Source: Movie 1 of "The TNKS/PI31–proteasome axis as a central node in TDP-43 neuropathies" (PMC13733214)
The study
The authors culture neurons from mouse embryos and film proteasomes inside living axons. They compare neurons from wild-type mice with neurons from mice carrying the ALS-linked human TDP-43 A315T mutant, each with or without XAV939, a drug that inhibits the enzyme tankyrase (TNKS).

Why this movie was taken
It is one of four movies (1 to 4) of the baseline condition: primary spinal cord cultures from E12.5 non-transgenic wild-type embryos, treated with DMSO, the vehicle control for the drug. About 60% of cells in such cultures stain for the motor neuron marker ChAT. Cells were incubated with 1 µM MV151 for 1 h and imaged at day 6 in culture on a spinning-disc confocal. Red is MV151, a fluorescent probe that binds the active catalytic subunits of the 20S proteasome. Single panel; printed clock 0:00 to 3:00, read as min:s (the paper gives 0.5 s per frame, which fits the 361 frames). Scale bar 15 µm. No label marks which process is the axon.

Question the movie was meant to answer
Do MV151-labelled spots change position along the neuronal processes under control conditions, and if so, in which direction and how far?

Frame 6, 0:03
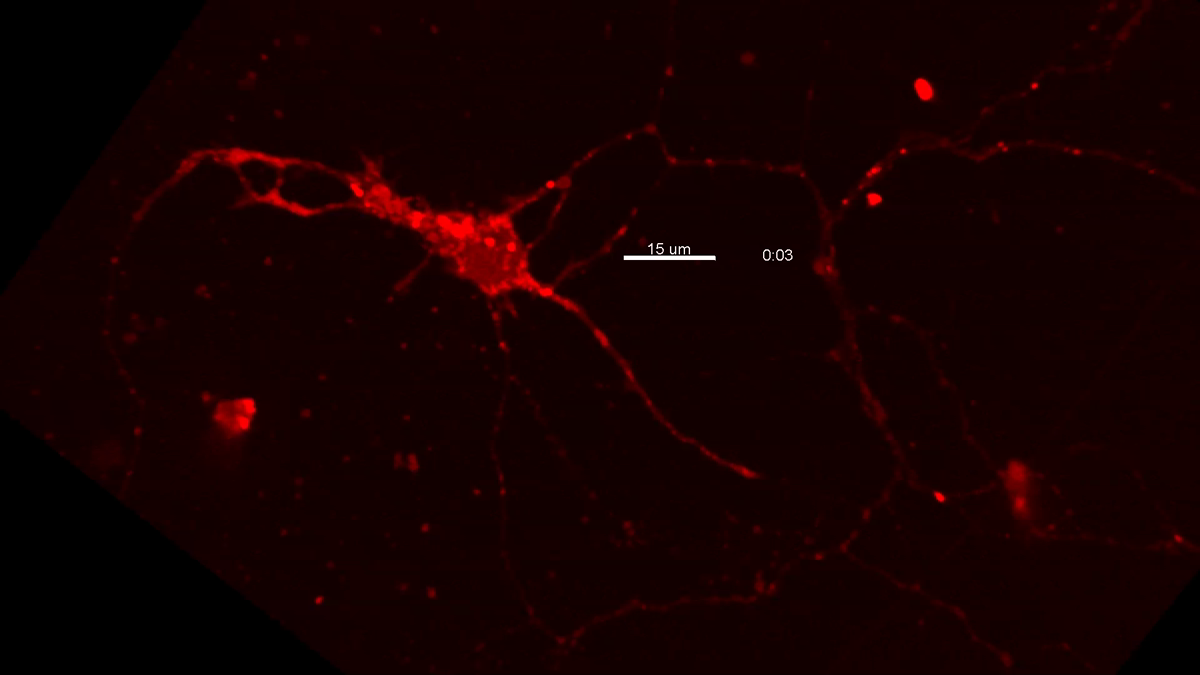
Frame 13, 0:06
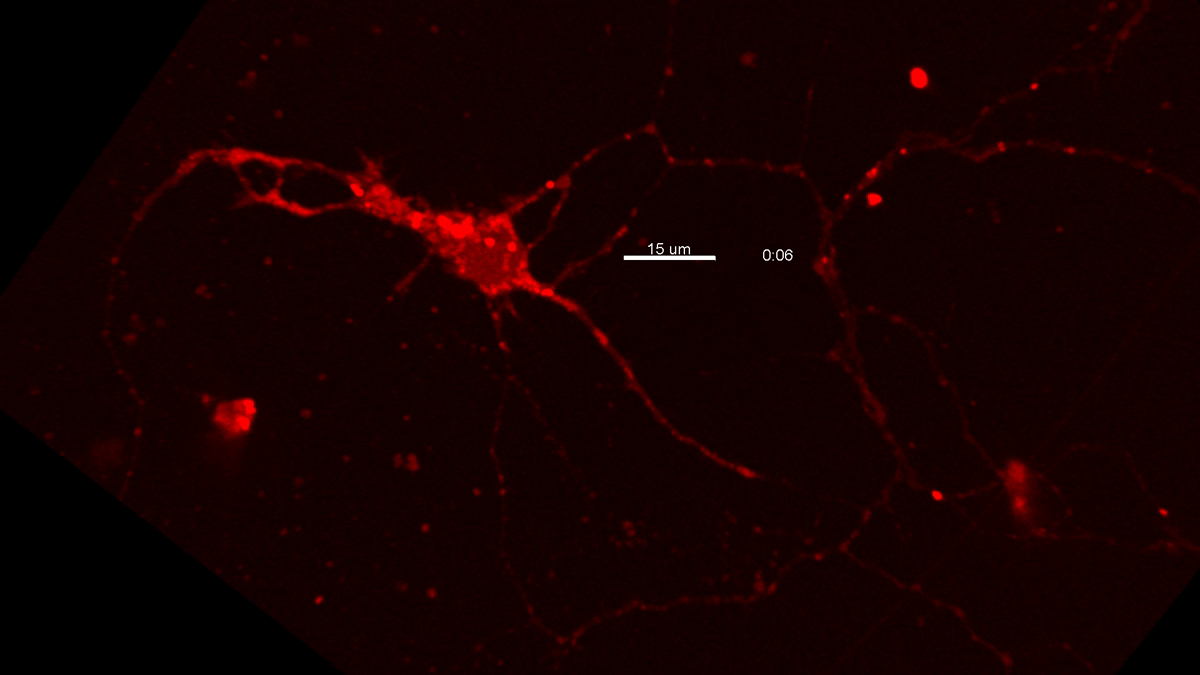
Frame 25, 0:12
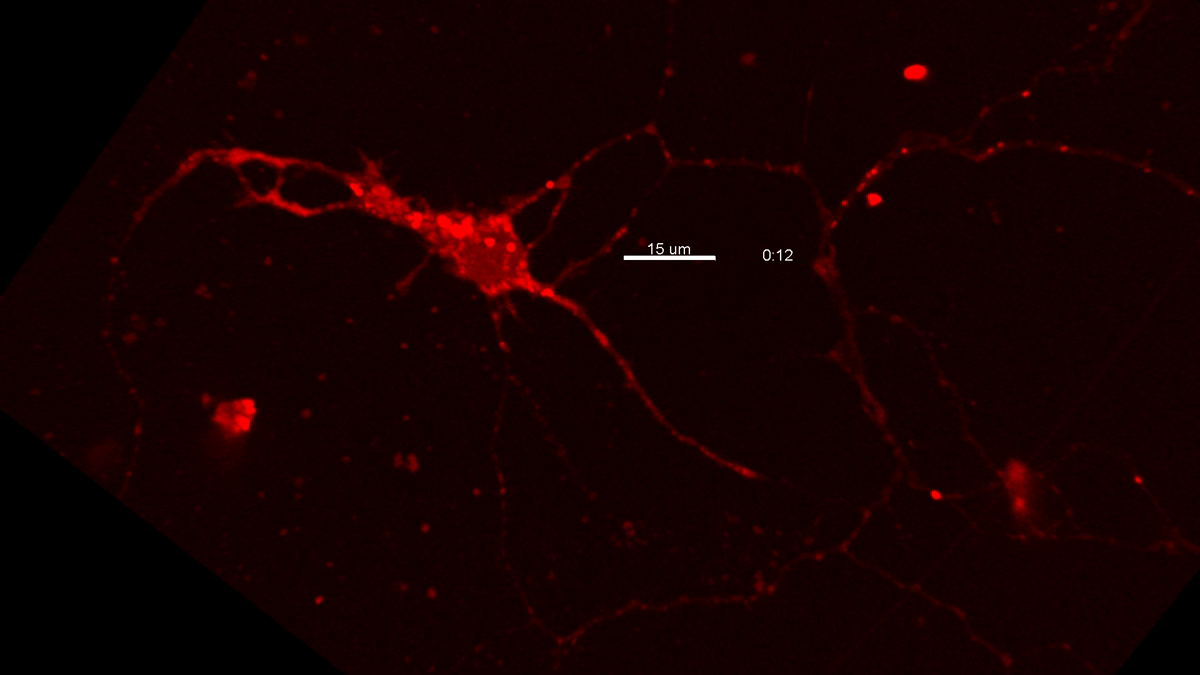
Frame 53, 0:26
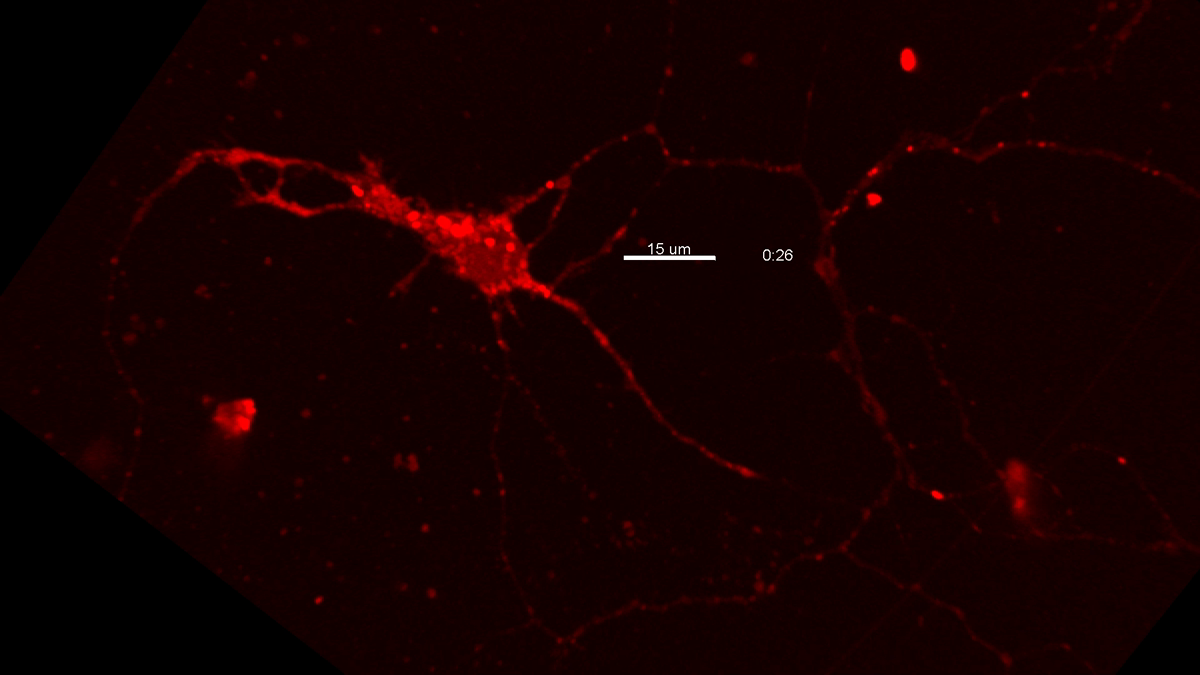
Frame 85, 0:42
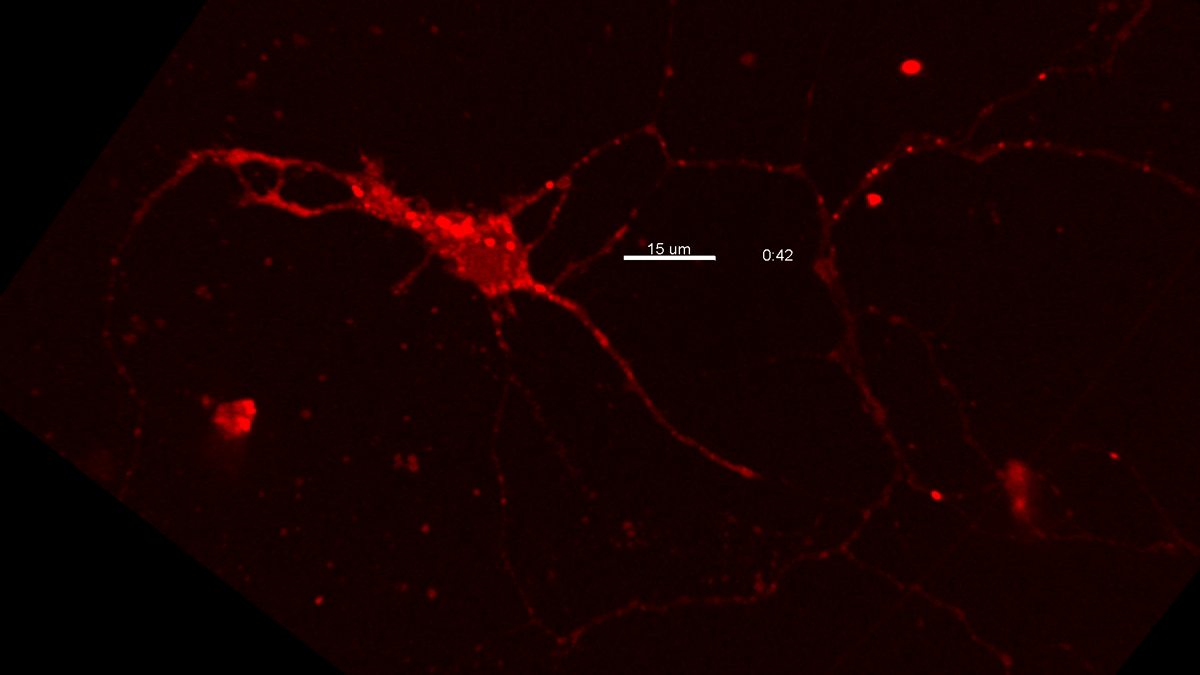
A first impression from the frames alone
Outward cargoes are faint and fast; soma-bound cargoes are brighter and slower. Seen: faint puncta run outward at about 1-1.6 µm/s along the long thin process. Another faint one leaves by the opposite-pole process at about 1 µm/s by 2:56. Brighter puncta on the bridging process creep toward the soma, averaging only 0.2-0.3 µm/s. Established: kinesin and dynein drive opposite senses on axonal microtubules, and degradative organelles tend to travel inward. Inference: MV151 may report two carriers, such as small proteasome units outward and larger, perhaps lysosome-related, bodies inward. If so, counting all spots as one population would mix two biologies when genotypes or drug are compared. Few puncta were seen, and the processes may simply differ in type.

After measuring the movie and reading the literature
Bright spots creep; faint spots run both ways
In one control neuron, 22 of 24 bright proteasome-probe track segments in one branched process crept toward the cell body, but faint ones ran both ways (13 outward, 8 inward) at similar speed, and none of three other control movies showed brighter spots going inward.

The question was whether MV151 spots in a control neuron form two streams: faint and fast outward, bright and slow inward. The tests that would show two carriers (an organelle colour, tagged proteasome, an axon marker) cannot be run on one-channel movies, and the direction rule failed in all three other control movies that could be tested.

The sightings themselves are largely real. Kymographs show faint spots leaving by the thin process under the soma at 1.2-1.6 µm/s, one leaving by the opposite-pole process at about 1 µm/s, and seven of seven bright long tracks on the bridge stepping toward the soma at 0.02-0.26 µm/s net. Drift and bleaching are small.

The generalisation is weaker. The reader compared outward traffic on one process with inward traffic on another. Within the bridge and its two distal branches, assumed to be one arbor, 22 of 24 bright segments go inward and inward spots are brighter (999 against 341, p=0.0006; p=0.002 after merging segments). But faint spots there go both ways, 13 outward and 8 inward, at similar speed (p=0.83). Taken singly, only one of those three processes shows a brightness difference by direction at p<0.05, and the opposite-pole process shows none. Brightness tracks net speed in the arbor (rho -0.54) but not on the thin or opposite-pole processes. During actual movement the relation fades (p=0.096), so much of the slowness is pausing.

Measurement contributes. A bright particle can lose up to 60% of its intensity in fast phases, and slow faint spots are hidden by the shaft. The arbor difference in brightness survives a comparison of moving phases only (303 against 770, p=0.001). Five of 24 testable faint segments did not exceed a masked noise null.

In Movie 2 brightness does not differ by direction; in Movies 3 and 4 the outward spots lean brighter, and bright outward spots in Movie 4 reach 0.87 µm/s. The brighter-is-slower trend has the same sign in all three but is significant in none.

Most likely the probe labels bodies of varied size, with pausing and direction bias that depend on the process. A retrograde autophagic class is plausible, since axonal autophagic vesicles move mainly inward at about 0.46 µm/s, but it is untested here.

The source separates velocities by direction and, in the text read, never by brightness. Its main figures could not be displayed. That pooled counts mix populations remains a possibility, not a finding.

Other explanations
1. Two carriers as proposed (small units outward, larger degradative bodies inward). For: 22 of 24 bright arbor segments inward, p=0.0006. Against: 8 faint inward segments as fast as the outward ones; 0 of 3 other control movies agree; bright outward puncta in Movies 1, 2, 3 and 4. Needed tests, not possible here: LysoTracker/LAMP1/LC3 colour, tagged 20S, axon marker. About 10% as stated.

2. Motion blur and compression dim fast puncta. For: V3 falls from 3409 (slow) to 1390 (above 0.8 µm/s), V2 3541 to 2203, D4b 635 to 326. Against as sole cause: fast phases of V2-V4 (1191-2203) are about 3-5 times the faint class (about 400), D7 about twice; moving-phase intensity still differs by direction in the arbor (303 versus 770, p=0.001); R4 shows no dimming. A contributor.

3. Process identity or polarity. The reader compared different processes. The thin one has only outward tracks. The bridge could be another neuron's axon meeting this soma, which would flip its sense. Cannot be resolved; about 40% that it affects the direction label.

4. Detection bias: slow faint puncta hide in the shaft. Inflates the faint-is-fast correlation by an unknown amount; not tested by injecting synthetic puncta.

5. Off-target or lysosomal MV151, or autofluorescence. Not tested in live neurons here; the paper shows MG132 abolishes the gel signal, which does not test puncta.

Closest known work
Nearest opened: PMC11134632 (passages): LC3 autophagic vesicles in axons; in rat optic nerve 85% of moving ones go retrograde, at 461 nm/s versus 316 nm/s anterograde, and in cultured cortical neurons no speed difference by direction. Same: strong inward bias and sub-µm/s speeds. Differs: marker, tissue, and no brightness-speed relation in the passages read. 
Also opened: PMC13733214 (source): same puncta split by direction, not by brightness. 
Abstracts only: PMC11455771, PMC5385568, PMC6884526 (autophagosomes/amphisomes moving to the soma), PMC3585007 (dynein/Jip3 and lysosomes). 
Not found in this collection: the source's ref 31 on PI31 and proteasome transport, and an earlier report on proteasome transport with membranes that I remember only by title (searches 26, 31, 36). They could already contain this. 
Left as new: only the description that, in one WT neuron, MV151 brightness goes with lower net speed and an inward bias within one arbor.

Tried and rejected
Drift, duplicates, bleaching as causes. Noise as cause of faint tracks: first null gave only 1 of 19 passing in the arbor because bright tracks filled it; with them masked 19 of 24 testable segments pass, 5 do not. Blur as sole cause: rejected, but it contributes. Thick tapered process left out because its puncta oscillate slowly both ways. Top-right branch seen in a check but not quantified, including a fast outward punctum. Not done: synthetic-punctum injection, automated unbiased tracking, blinded waypoints, opening XAV939 movies.

